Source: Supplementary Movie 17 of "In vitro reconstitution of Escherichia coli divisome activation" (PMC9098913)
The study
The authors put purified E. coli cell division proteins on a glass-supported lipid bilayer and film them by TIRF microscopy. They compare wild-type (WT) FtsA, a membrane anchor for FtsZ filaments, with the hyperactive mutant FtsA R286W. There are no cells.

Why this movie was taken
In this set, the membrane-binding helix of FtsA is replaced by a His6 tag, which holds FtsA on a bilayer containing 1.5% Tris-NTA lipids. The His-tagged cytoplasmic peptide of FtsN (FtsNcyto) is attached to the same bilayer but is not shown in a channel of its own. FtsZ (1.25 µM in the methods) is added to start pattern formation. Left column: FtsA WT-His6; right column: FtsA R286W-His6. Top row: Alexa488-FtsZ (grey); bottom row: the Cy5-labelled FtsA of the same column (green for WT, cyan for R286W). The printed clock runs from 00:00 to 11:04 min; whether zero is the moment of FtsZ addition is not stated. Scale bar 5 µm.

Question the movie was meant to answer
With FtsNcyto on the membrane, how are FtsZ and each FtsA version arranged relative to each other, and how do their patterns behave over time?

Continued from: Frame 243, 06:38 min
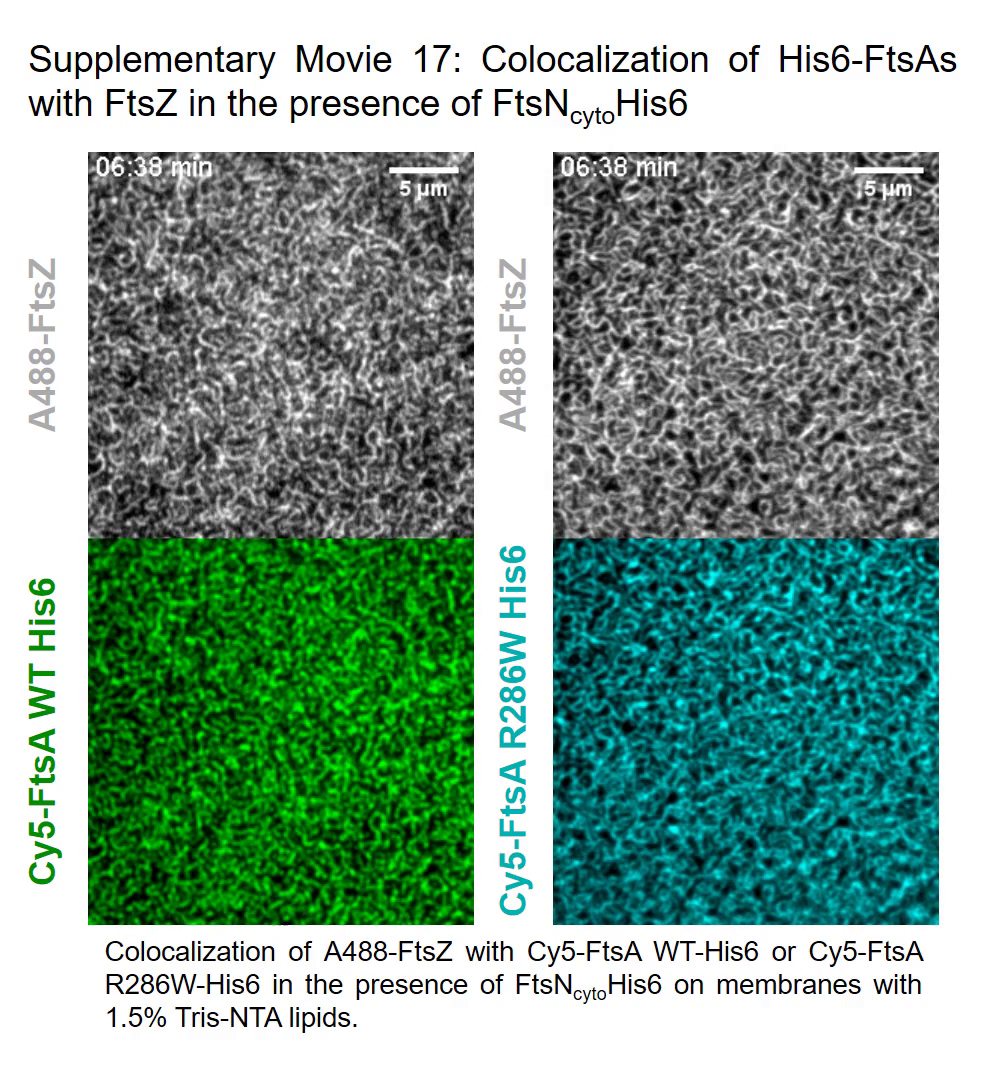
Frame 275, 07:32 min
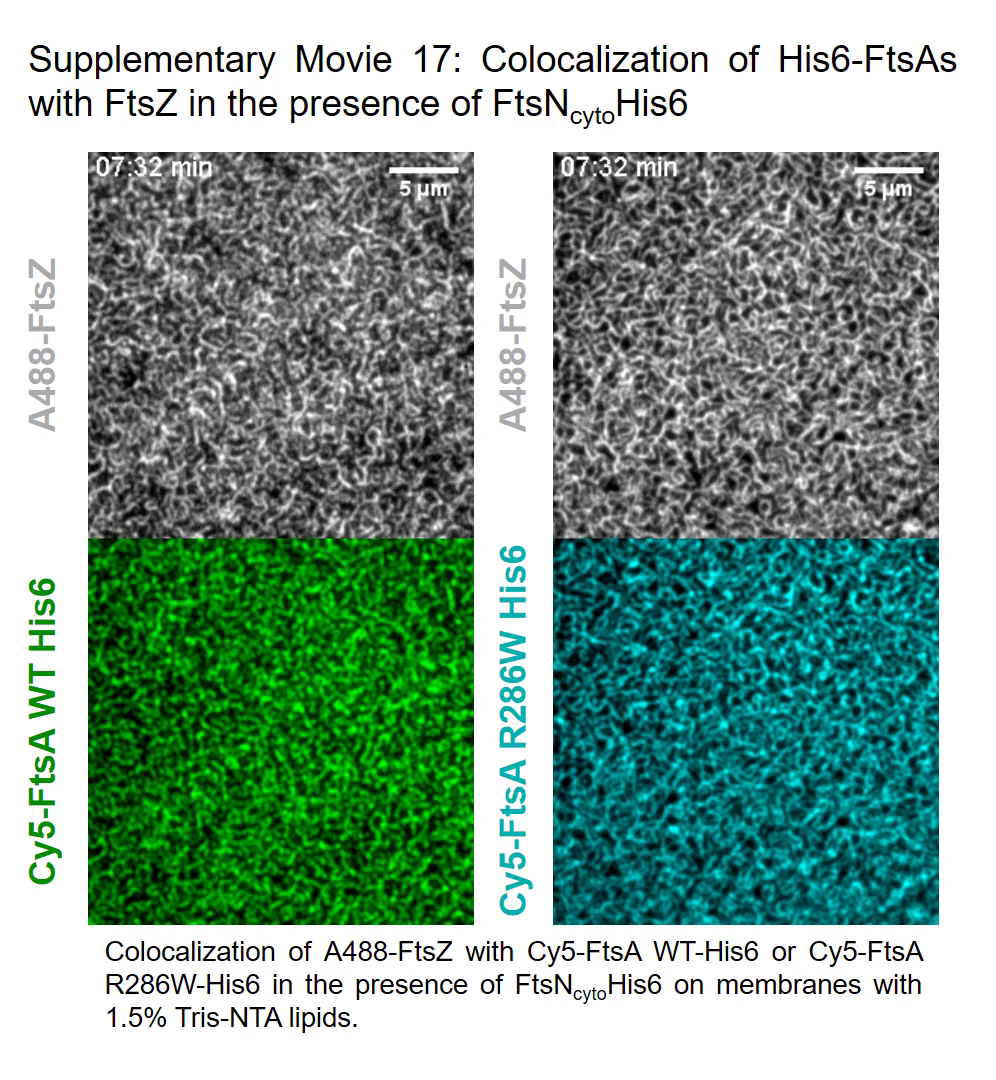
FtsZ on WT FtsA holds its network at constant density and varies mainly in how brightly each path is filled. The hooked strand and the small spot beside it are in the same place at 06:38 and 07:32, as they have been from the start, and WT FtsA marks the same hook beneath. Elsewhere, a curved strand gains FtsZ from about 07:12 and is bright by 07:32. Extra filaments binding along that path, or a bundle forming there, could account for it. The filament-poor gap stays open.

Lasting paths with variable occupancy fit two mechanisms. Filaments may repeatedly grow and shrink along an FtsA track, or long-lived filaments may be joined and left by others. No end can be tracked to choose between them.

WT FtsA keeps its pattern. On R286W, FtsZ and FtsA retain their shared strands and main gaps, with no sign of network loss.

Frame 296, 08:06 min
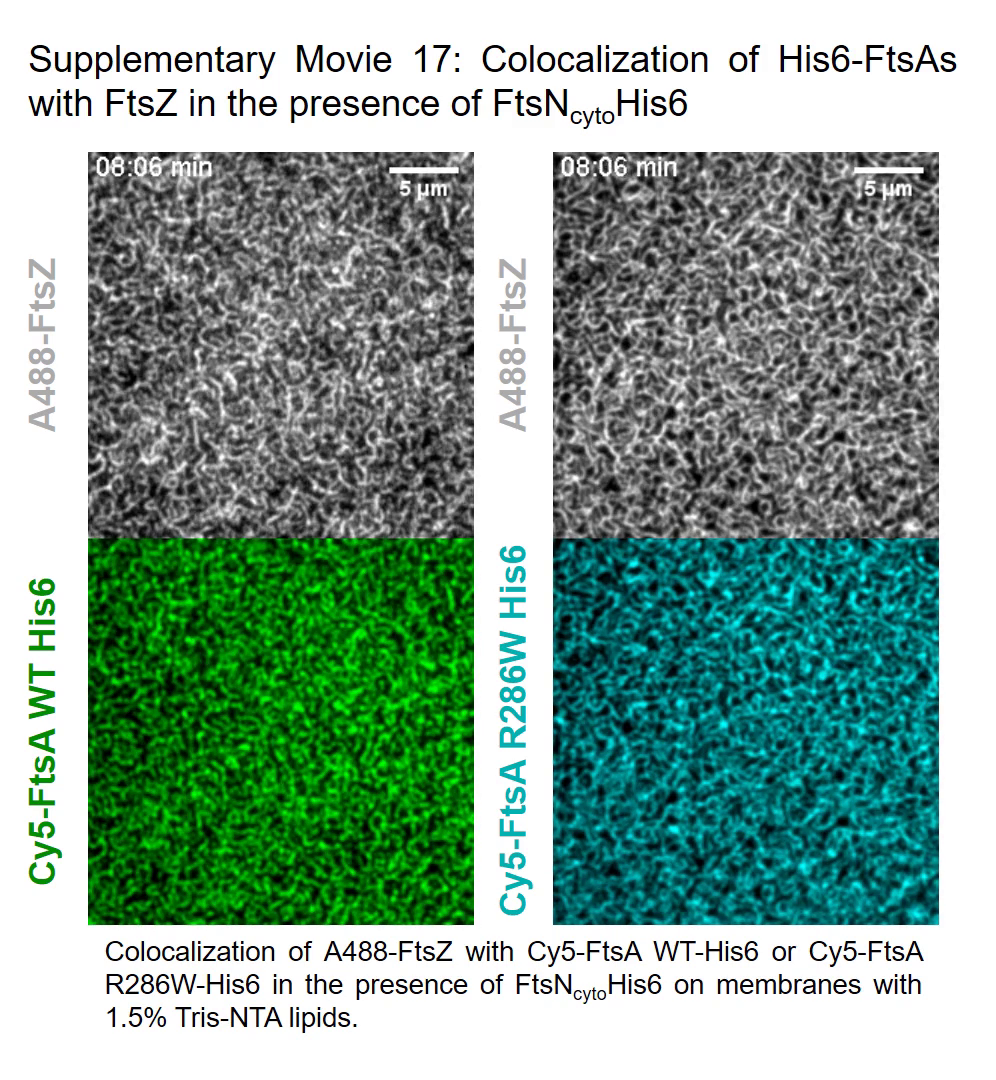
FtsZ on WT FtsA gives a short-lived rise along one path and then loses it: the curved strand that was brightening stands out most at 07:38–07:42 and has blended back into the mesh by 08:06. It fades in place, without a bright end running along it, and small loops near it stay recognisable. The extra filaments probably came off or depolymerised until the strand matched its neighbours. Such episodes show that FtsZ can be added and removed locally, even though the network as a whole is steady.

The hook and its spot remain beside each other, and the filament-poor gap is no smaller than before. A spot that stays this constant while filaments vary around it looks like a small aggregate or pinned cluster.

WT FtsA shows no matching rise and fall at this timescale. On R286W, FtsZ and FtsA keep their strands and gaps for another half minute.

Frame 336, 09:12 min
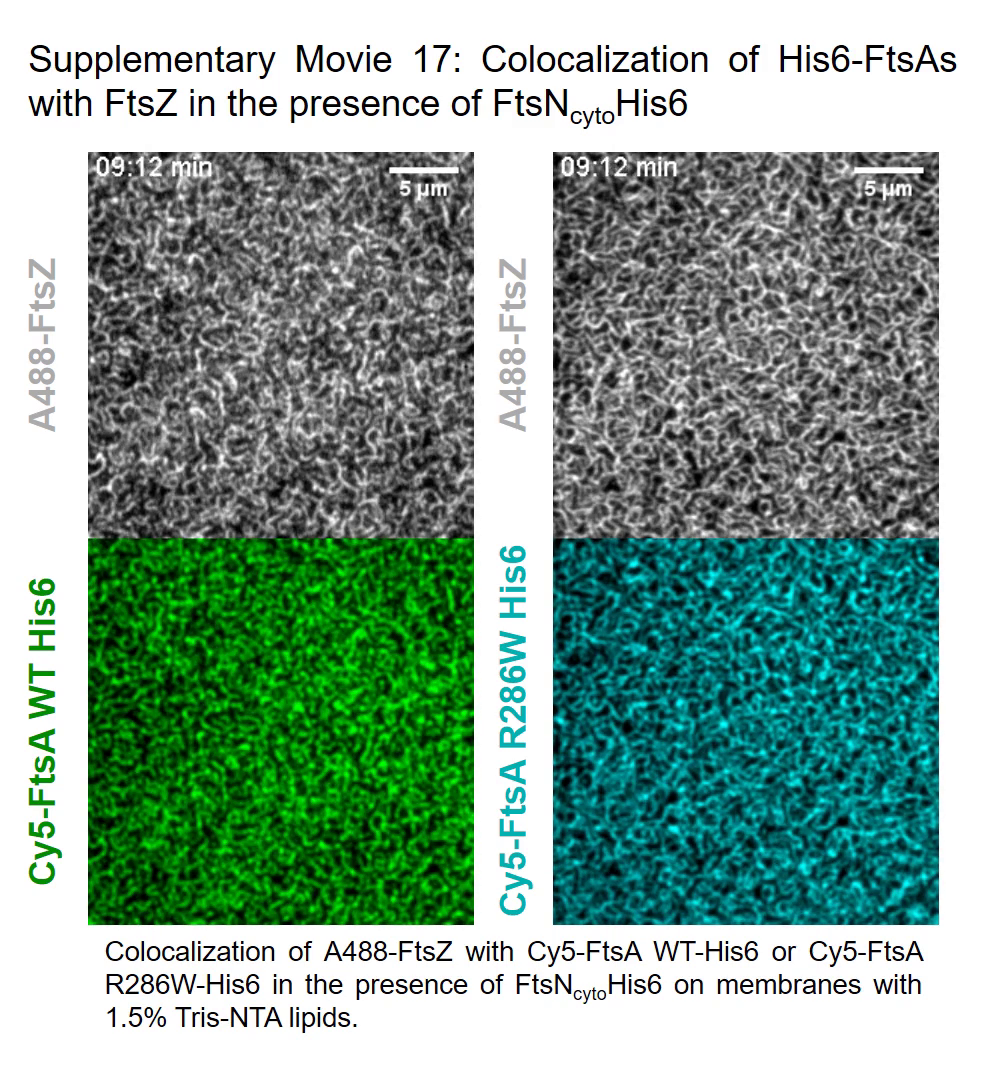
FtsZ on WT FtsA does not visibly reorganise over this minute. The hook, the spot beside it, the loop on its stem and the filament-poor gap are all where they were, and the FtsZ pattern at 09:12 correlates with that at 08:06 at 0.94. The spot has kept close to twice the mean intensity since the movie began, so it is more likely a small aggregate or pinned cluster than a chance crossing of filaments. The gap has stayed open for the whole movie, at roughly 2–3 µm². WT FtsA is also sparse in part of it, although the two outlines do not match exactly. A local lack of anchors could therefore be one reason that FtsZ does not settle there.

Short arcs still brighten and dim within seconds, but they do so along fixed paths and without an end that can be followed.

WT FtsA holds its pattern. On R286W, FtsZ and FtsA keep their shared strands and gaps, so any subunit exchange preserves the layout there as well.

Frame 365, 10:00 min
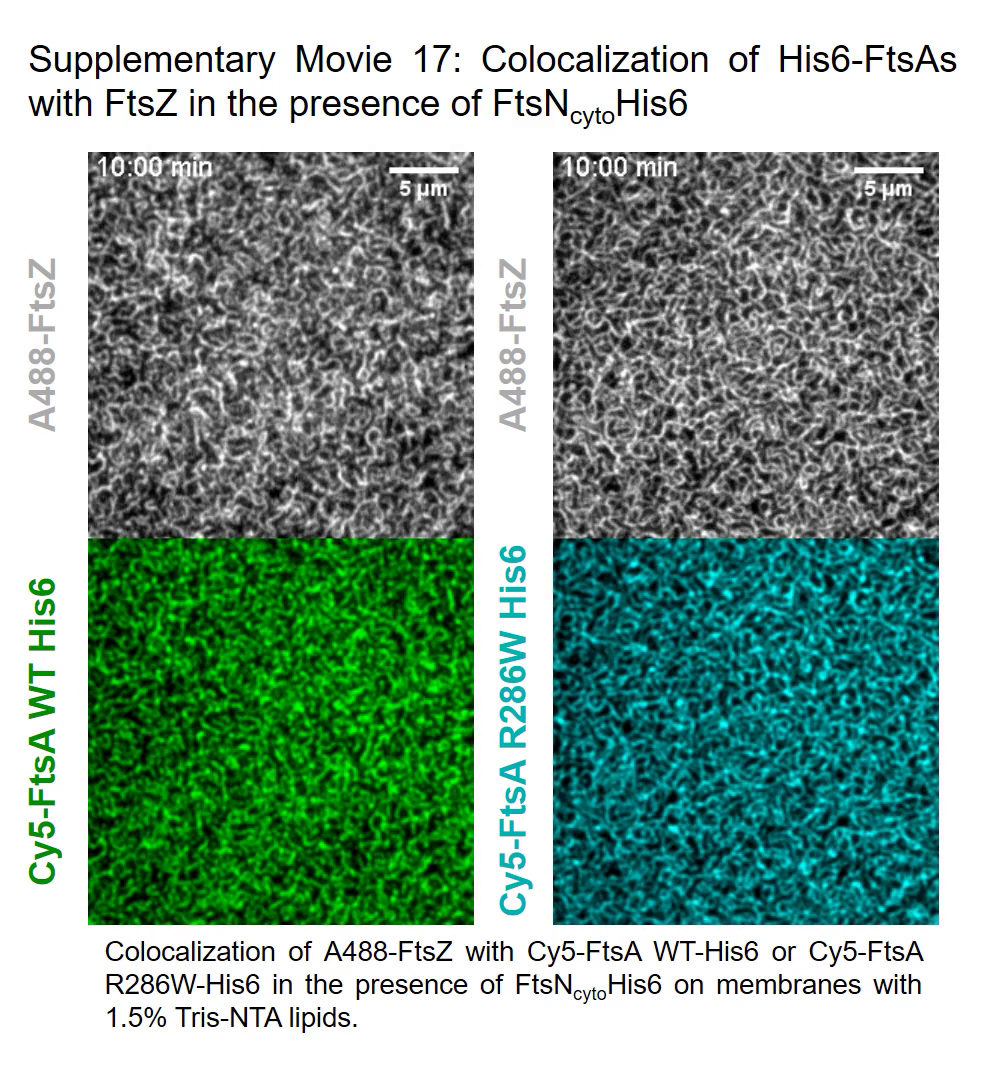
FtsZ on WT FtsA keeps a loop about a micrometre across, on a short stem, that is clear at 09:44 and 10:00 and has kept its shape since the start. WT FtsA forms the same loop beneath it. FtsZ's natural curvature, or curved filaments meeting end to side, could shape it, and the FtsA track would then keep it there. In earlier reconstitutions, treadmilling FtsZ formed dynamic rings and vortices on flat membranes (PMC5979038). This loop shows no rotation and no advancing end.

The pinned spot and the filament-poor gap also remain. After ten minutes the WT FtsZ pattern still correlates with the first frames at 0.85, and on R286W at 0.87, so the two networks are almost equally persistent.

FtsA is not frozen either. Where FtsZ has slowly gained or lost signal over these minutes, FtsA has tended to change in the same direction, on WT as well as R286W. The two proteins therefore drift together as one network, although brief FtsZ flicker leaves hardly a trace in FtsA.

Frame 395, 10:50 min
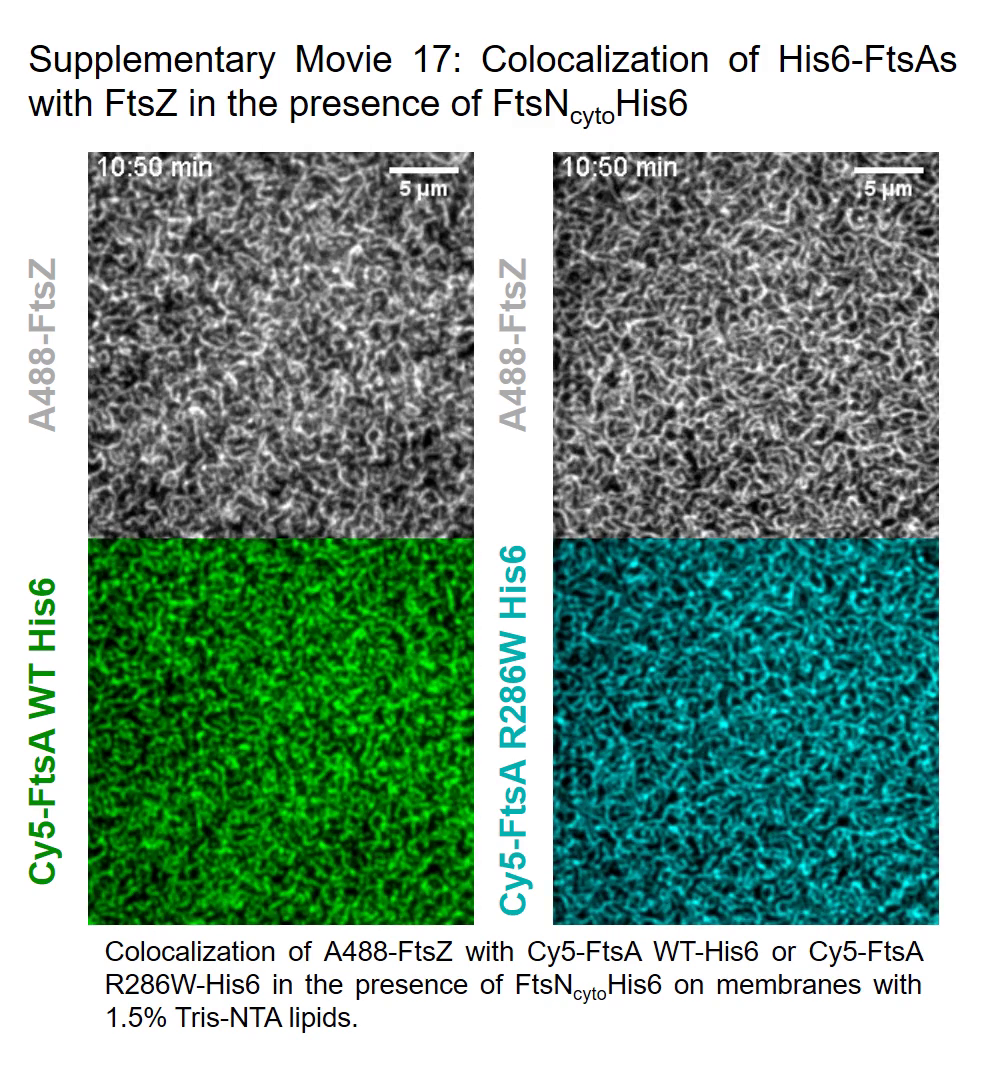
FtsZ on WT FtsA continues to occupy the same paths. The loop on its stem is unchanged at 10:50. The hook beside the small spot gains some FtsZ between 10:00 and 10:50, along the outline it has had all along. That is refilling of a lasting strand, probably by filaments binding or growing on FtsA that never left. The filament-poor gap also remains.

WT FtsA keeps its fine pattern, with strands beneath the hook and the loop, so its layout still matches FtsZ closely. Molecules may nevertheless exchange within it. On R286W, the two proteins keep their main strands and gaps, with no clear sign of disassembly.

Nearly eleven minutes of persistence on both membranes fits a cooperative FtsA–FtsZ network. In the study's companion movies of the same His-tagged FtsA versions at this lipid ratio without FtsNcyto, FtsZ patterns change much more over a comparable run of frames. FtsNcyto therefore probably helps to hold the strands in place, though those fields come from separate experiments.

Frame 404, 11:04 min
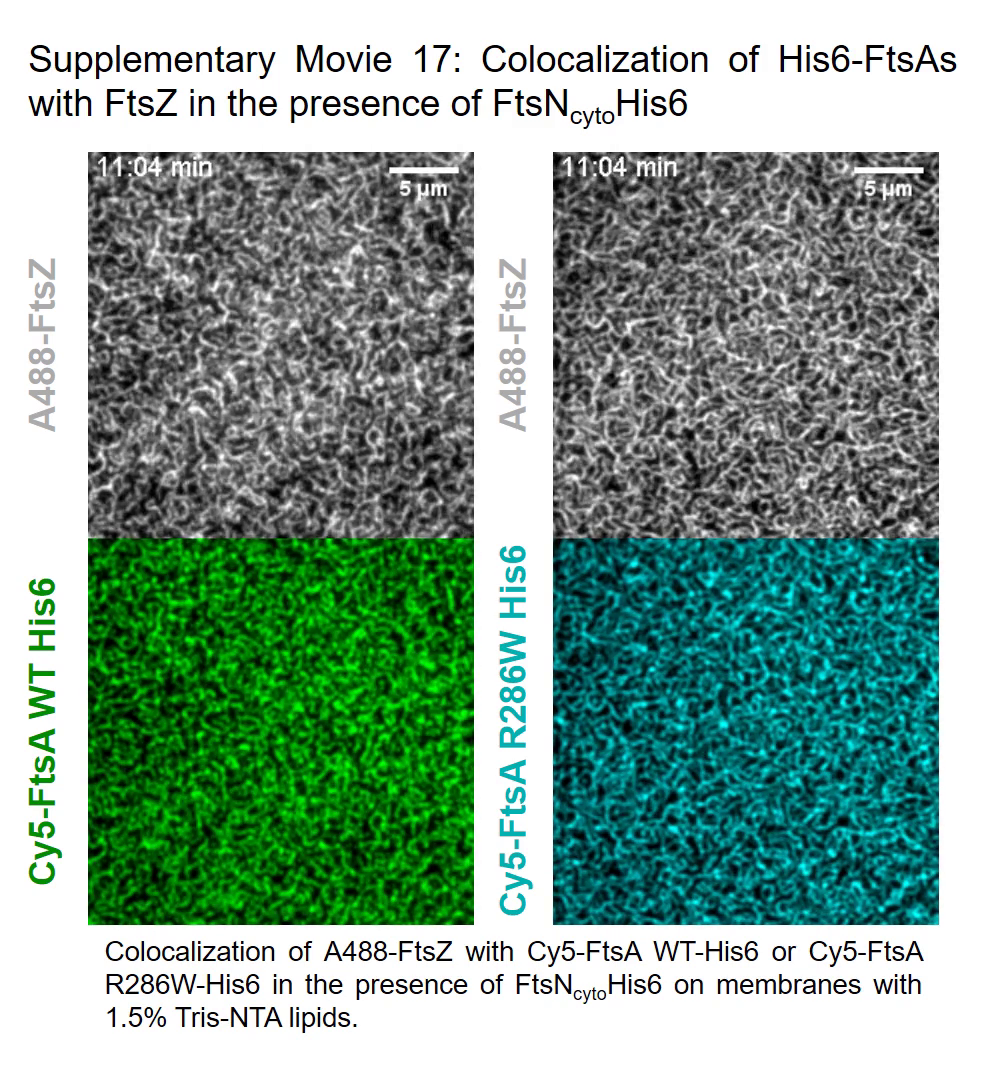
FtsZ ends the movie in the same network it began with on both membranes. In these last 14 s nothing reorganises: the loop on its stem keeps its round outline at 11:04, as do the hook, the spot beside it and the filament-poor gap on WT FtsA. Only strand brightness flickers slightly. No end can be followed along a path, so treadmilling, if it occurs, must run along fixed tracks or stay hidden within overlapping filaments.

Over eleven minutes neither network clears or coarsens. FtsZ stays aligned with its FtsA throughout, WT almost as closely as R286W. WT FtsZ flickers somewhat more, but its layout is about as lasting. With FtsNcyto on the membrane, WT FtsA therefore behaves much like the hyperactive mutant: it joins the FtsZ strands and shares their stability. An FtsN-driven switch to an active, filament-forming state of FtsA would explain this, though these images do not report FtsA's oligomeric form.

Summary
FtsZ filaments are held on the bilayer by His-tagged FtsA, with FtsNcyto also attached. Both membranes carry a dense mesh of short, curved FtsZ strands at 00:00, so the movie shows maintenance rather than assembly. Both meshes keep their layout to 11:04. On WT FtsA, a hooked strand with a compact spot beside it, a loop on a short stem and a filament-poor gap last the whole movie, and the hook and loop are marked by FtsA as well. Changes are local: FtsZ fills one edge of the gap at about 02:20–03:20, over an FtsA strand already there; a spot comes and goes at about 05:24–06:18; and a curved strand brightens and fades at about 07:12–08:06. Strands also flicker for around ten seconds, more on WT, which may be exchange or smoothed noise. No filament end could be followed, so treadmilling is not shown. On R286W, FtsZ and FtsA soften together in part of the field from about 04:30 and sharpen in place near 05:14–05:20, as expected of focus drift. Neither membrane clears or reorganises into large bundles.

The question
With FtsNcyto on the membrane, both FtsA versions lie along the FtsZ strands and both patterns persist. After correcting a fixed 0.2 µm offset between channels, FtsZ and FtsA correlate at about 0.75 on WT and 0.79 on R286W throughout. Averaged over 20 s and corrected for drift, each FtsZ pattern still correlates with itself at about 0.87–0.88 after ten minutes. The 00:00, 03:16 and 11:04 frames show this best. The WT result matters most: in the companion movie without FtsNcyto, WT-His6 at 1.5% Tris-NTA is nearly even and follows FtsZ poorly, whereas R286W-His6 is already patterned. FtsNcyto thus probably makes WT FtsA behave like the mutant. There is one field per condition and the controls are separate experiments, so reproducibility cannot be judged here.

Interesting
First, WT FtsA joins FtsZ strands when FtsNcyto is present. FtsN converts FtsA from minirings to double filaments in electron microscopy (PMC7613929), and that switch could create sites or shapes that align with FtsZ. I am fairly confident of the alignment, less of the cause. An FtsNcyto mutant unable to bind FtsA, on the same membrane, would test it.

Second, the layouts are unusually lasting. Without FtsNcyto at this lipid ratio, the companion movies show FtsZ patterns changing much more. Filaments may treadmill along fixed FtsA tracks, or FtsZ turnover may be slowed. In the companion bleaching movie with FtsNcyto, FtsA of both versions refills only slightly in about three minutes, which supports a slow FtsA track. FtsZ single-molecule lifetimes and GTPase rates would separate the options.

Third, FtsZ and FtsA are coupled on slow but hardly on fast timescales. Changes in the two patterns correlate weakly over 20 s and more strongly over five to ten minutes, on WT as on R286W. FtsZ may come and go quickly on FtsA that reorganises only when FtsZ occupancy changes for long. Image smoothing could exaggerate the difference; simultaneous unaveraged imaging of both proteins would test it.

